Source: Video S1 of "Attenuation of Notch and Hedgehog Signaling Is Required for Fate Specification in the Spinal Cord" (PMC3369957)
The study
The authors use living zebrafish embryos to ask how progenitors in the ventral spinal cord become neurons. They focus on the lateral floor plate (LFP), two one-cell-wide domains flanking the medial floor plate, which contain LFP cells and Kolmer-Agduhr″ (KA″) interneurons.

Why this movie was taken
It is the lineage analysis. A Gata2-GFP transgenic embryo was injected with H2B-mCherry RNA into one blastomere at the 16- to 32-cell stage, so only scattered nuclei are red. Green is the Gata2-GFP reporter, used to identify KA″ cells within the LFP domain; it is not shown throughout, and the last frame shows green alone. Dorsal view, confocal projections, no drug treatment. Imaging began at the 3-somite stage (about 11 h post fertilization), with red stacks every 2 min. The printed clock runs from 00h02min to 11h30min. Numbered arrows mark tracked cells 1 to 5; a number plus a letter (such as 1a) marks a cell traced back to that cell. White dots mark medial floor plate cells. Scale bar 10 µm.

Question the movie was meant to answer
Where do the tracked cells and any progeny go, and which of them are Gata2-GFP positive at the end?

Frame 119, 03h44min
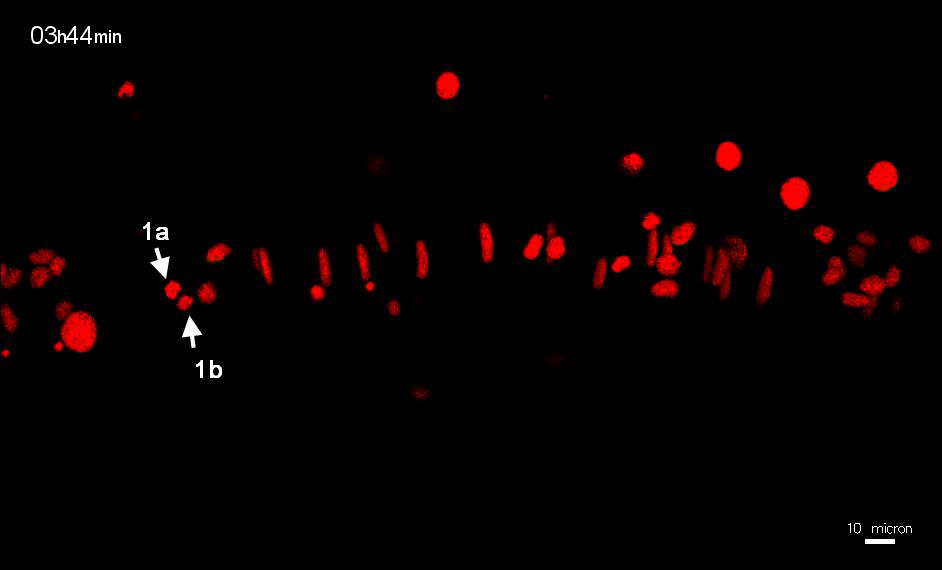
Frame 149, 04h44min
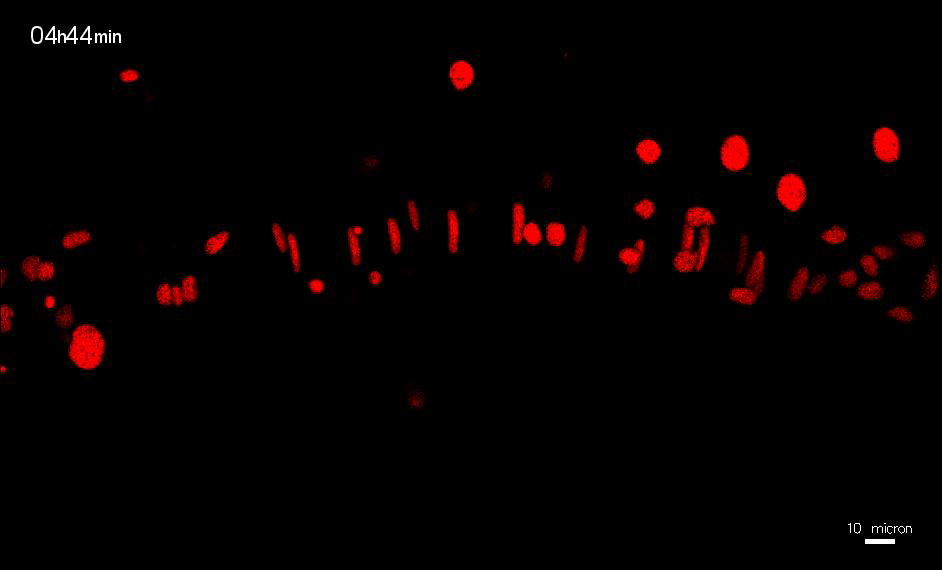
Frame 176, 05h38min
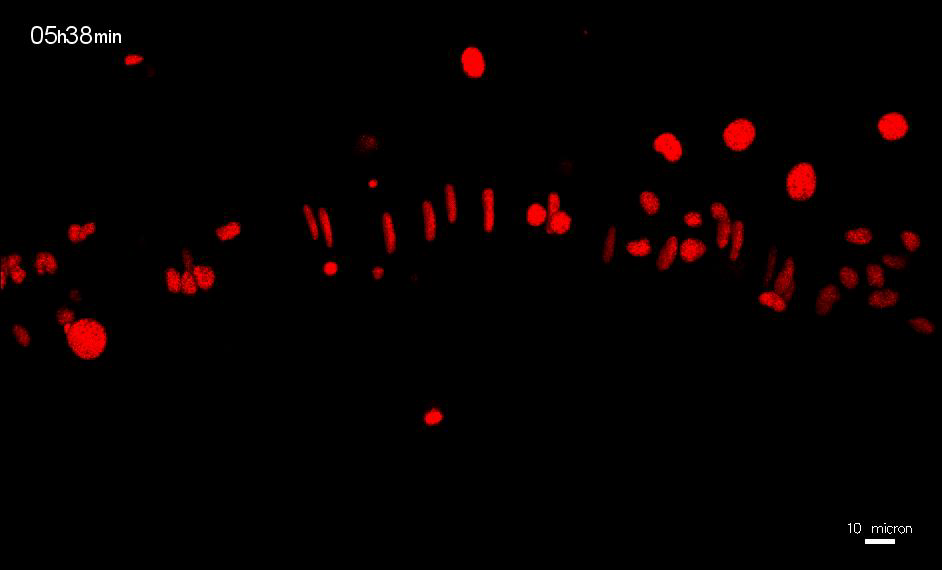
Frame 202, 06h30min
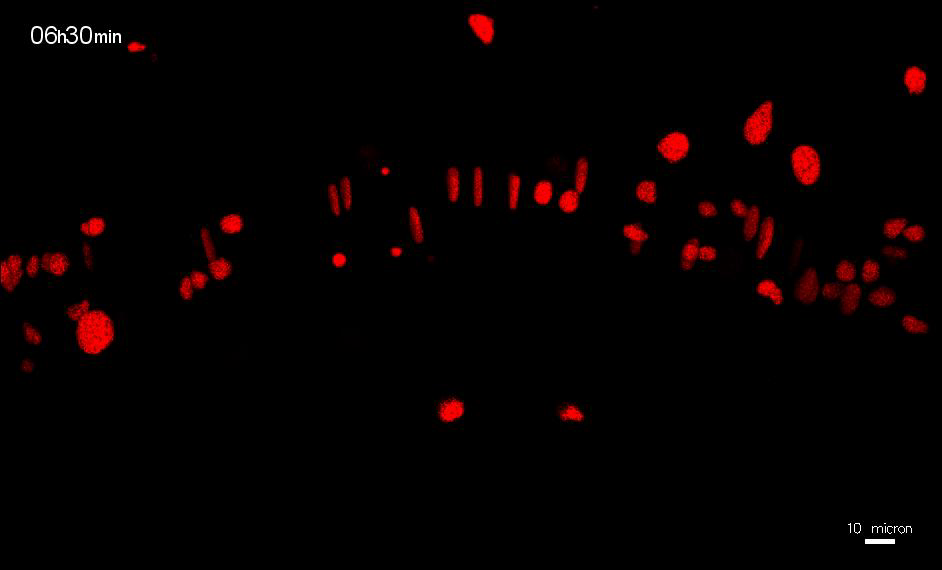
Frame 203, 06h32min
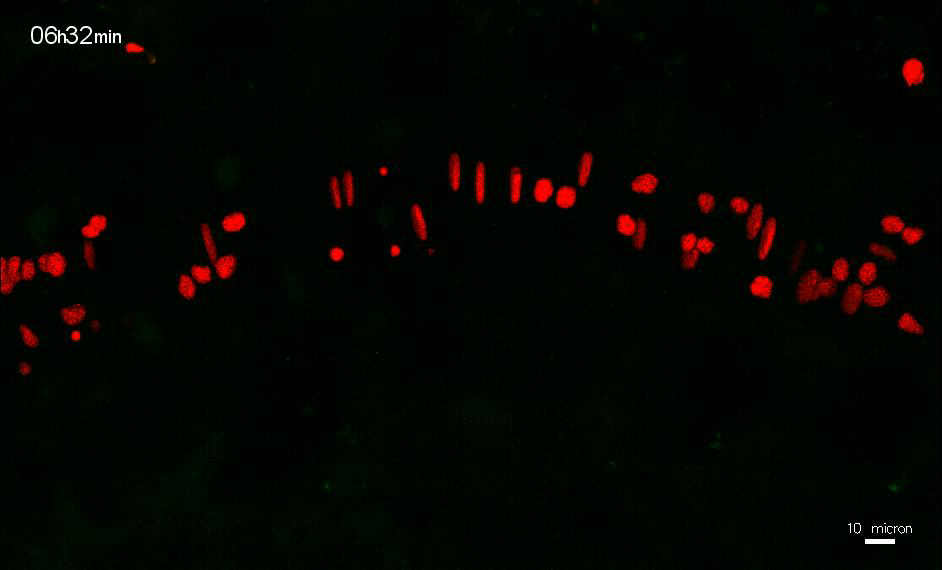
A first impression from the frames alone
Close sisters from one lateral progenitor end with different Gata2-GFP states. Seen: cell 1 divides by 03h44min off the midline. 1a and 1b stay on the same side as near neighbours, and at 11h30min only 1a has weak GFP. Inference: the progenitor could yield a KA'' neuron and an LFP-like cell without moving the sisters to different territories, so the choice would be local and made after, or at, the last division. For over an hour (about 04h22min to 05h30min) a daughter of another progenitor, 2a, is packed against the pair and later moves away, so contact with non-sisters could matter as much as contact between sisters. Established elsewhere: Notch restrains neuronal differentiation, but it is not tested here. This is one family, and 1b may simply be late.

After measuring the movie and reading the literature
One of two adjacent sisters becomes a neuron
In one of five tracked families in this movie, a spinal cord progenitor gives two cells that stay side by side and, about eight hours later, only one carries the weak green neuron marker; the paper itself already labels and counts this outcome.

Some things this movie cannot test: there is no optical section, no marker for 1b, no Notch reporter and no frame after 11h30. What follows concerns one family of five tracked.

The lateral floor plate of the fish spinal cord mixes KA'' neurons with progenitor-like LFP cells. The first reader saw one progenitor give two daughters that stay together yet end with different Gata2-GFP states, and suggested a local choice in which non-sister cell 2a might matter.

The observation holds. Cell 1 condenses at frames 114-116 and is two nuclei by 118-119. The sisters then stay about 3-8 um apart. At 11h30 green under nucleus 1a is 44, against 13 under 1b. The green body covers all of nucleus 1a and none of 1b. Of the ten marked daughters only 1a is covered; 3b and 4a touch bright neighbours at an edge. The signal is weak, and a test went partly against it: 4% of randomly placed nucleus-sized discs are also fully covered, so one chance overlay among ten cells is possible. The authors' separate rendering still shows 1a green. Two hours without images precede the final stack.

Proximity alone predicts nothing: sisters 5a and 5b are equally close and both negative. The contact statement also needs correcting. 2a lies against 1b, not 1a, for about two hours, and itself ends GFP-negative. The reader missed an unlabelled cell between 1b and 2a whose GFP rises from about 07h30-08h. That is suggestive only, in one family, from nuclei without membranes.

The source paper already contains the finding. Its Figure 2 legend states that cell 1 generates KA'' cell 1a and LFP cell 1b, Figure S1 shows this very family, and 6 of 25 divisions were of this type. It notes that siblings may remain neighbours, and proposes equivalent daughters resolved by cell interactions or chance Notch differences, leaving unequal inheritance open. Its Methods describe later stacks taken to confirm that all KA'' cells had switched on GFP, which weakens the idea that 1b was late, though those stacks are not shown. Later work describes spinal neurons inhibiting others at a distance.

My judgement: an ordinary KA''/LFP outcome, about 82%; 1b merely late, 8%; overlay, 8%; tracking error, 2%. A local, post-division or Notch-based cause is untested in this pair. Only the contact time and the neighbour's time course were not found in the paper, and one family gives them little weight.

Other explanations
Outcome rivals (with the best explanation, about 100%):
1) 1b is only late. FOR: 1a is itself dim; 3 of 25 divisions give two KA'' cells. AGAINST: 1b at background (13); authors' later confirmatory stacks; adjacent KA'' cells are called extremely rare. About 8%.
2) 1a's GFP belongs to an unlabelled cell above or below. FOR: chance full cover 4% per disc, ten daughters; an unmarked red nucleus beside 3b at (740,121) reads 90 +/- 52 where a bright green cell overlaps it. AGAINST: 1a's green is even and fits round the nucleus, persists in the separate Fig 2C rendering, and the authors had the stack. About 8%.
3) Tracking error across the two-hour gap or overlap that matters. About 2%.
Mechanism rivals, given a real difference (not separable by this movie):
4) Unequal inheritance at division. Authors do not exclude it but favour initially equivalent daughters; division axis did not predict outcome in preliminary data. About 25% as a contributor.
5) Contact with 2a biased the pair. FOR: about 2 h beside 1b only. AGAINST: 2a ends GFP-negative, so it is a poor inhibitor candidate; nuclei are not membranes; n = 1. About 5%.

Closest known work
Nearest: PMC3369957 (opened, the source): same cells, same conclusion, same local Notch model. Left over: only the length of 1b-2a apposition and the rise of GFP in the unlabelled neighbour, both n = 1.
PMC7581942 (passages read, KA review): repeats that LFP progenitors form KA'' cells by symmetric and asymmetric divisions.
PMC6733594 (passages read): Notch maintains Hh response in spinal progenitors; no sister pairs in those passages.
PMC6584357 (passages read): zebrafish spinal neurons inhibit differentiation at several cell diameters by Delta-bearing protrusions, and treats Delta-Notch in asymmetric divisions as likely sister-exclusive; covers the non-sister contact idea.
Abstract openings only: PMC9799969 (Notch-differentiated V2a/V2b sisters), PMC11006876 (Sara endosome inheritance and spinal precursor lineage), PMC7345741 (review of neuron influence on progenitor fates).

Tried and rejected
My first draft named the 45 +/- 45 object at (732,131) as 4a; that was wrong. It is 3b merged with an unmarked red nucleus; separated, 3b reads 22.6, 4a 22.5 and the unmarked nucleus 90.
A watershed tracker lost 2a while nuclei overlapped; a three-component fit replaced it and was checked by eye on 22 frames. The '1a-2a no gap' count in a check is the line running through 1b and is not contact.
Green under red nuclei in frames 203-292 is unreadable because of compression ringing, so the onset of 1a's GFP was not estimated.
Nuclear size at birth (27 vs 21 um2) was not pursued: projected area, one pair.
Video S2 cannot test the claim.

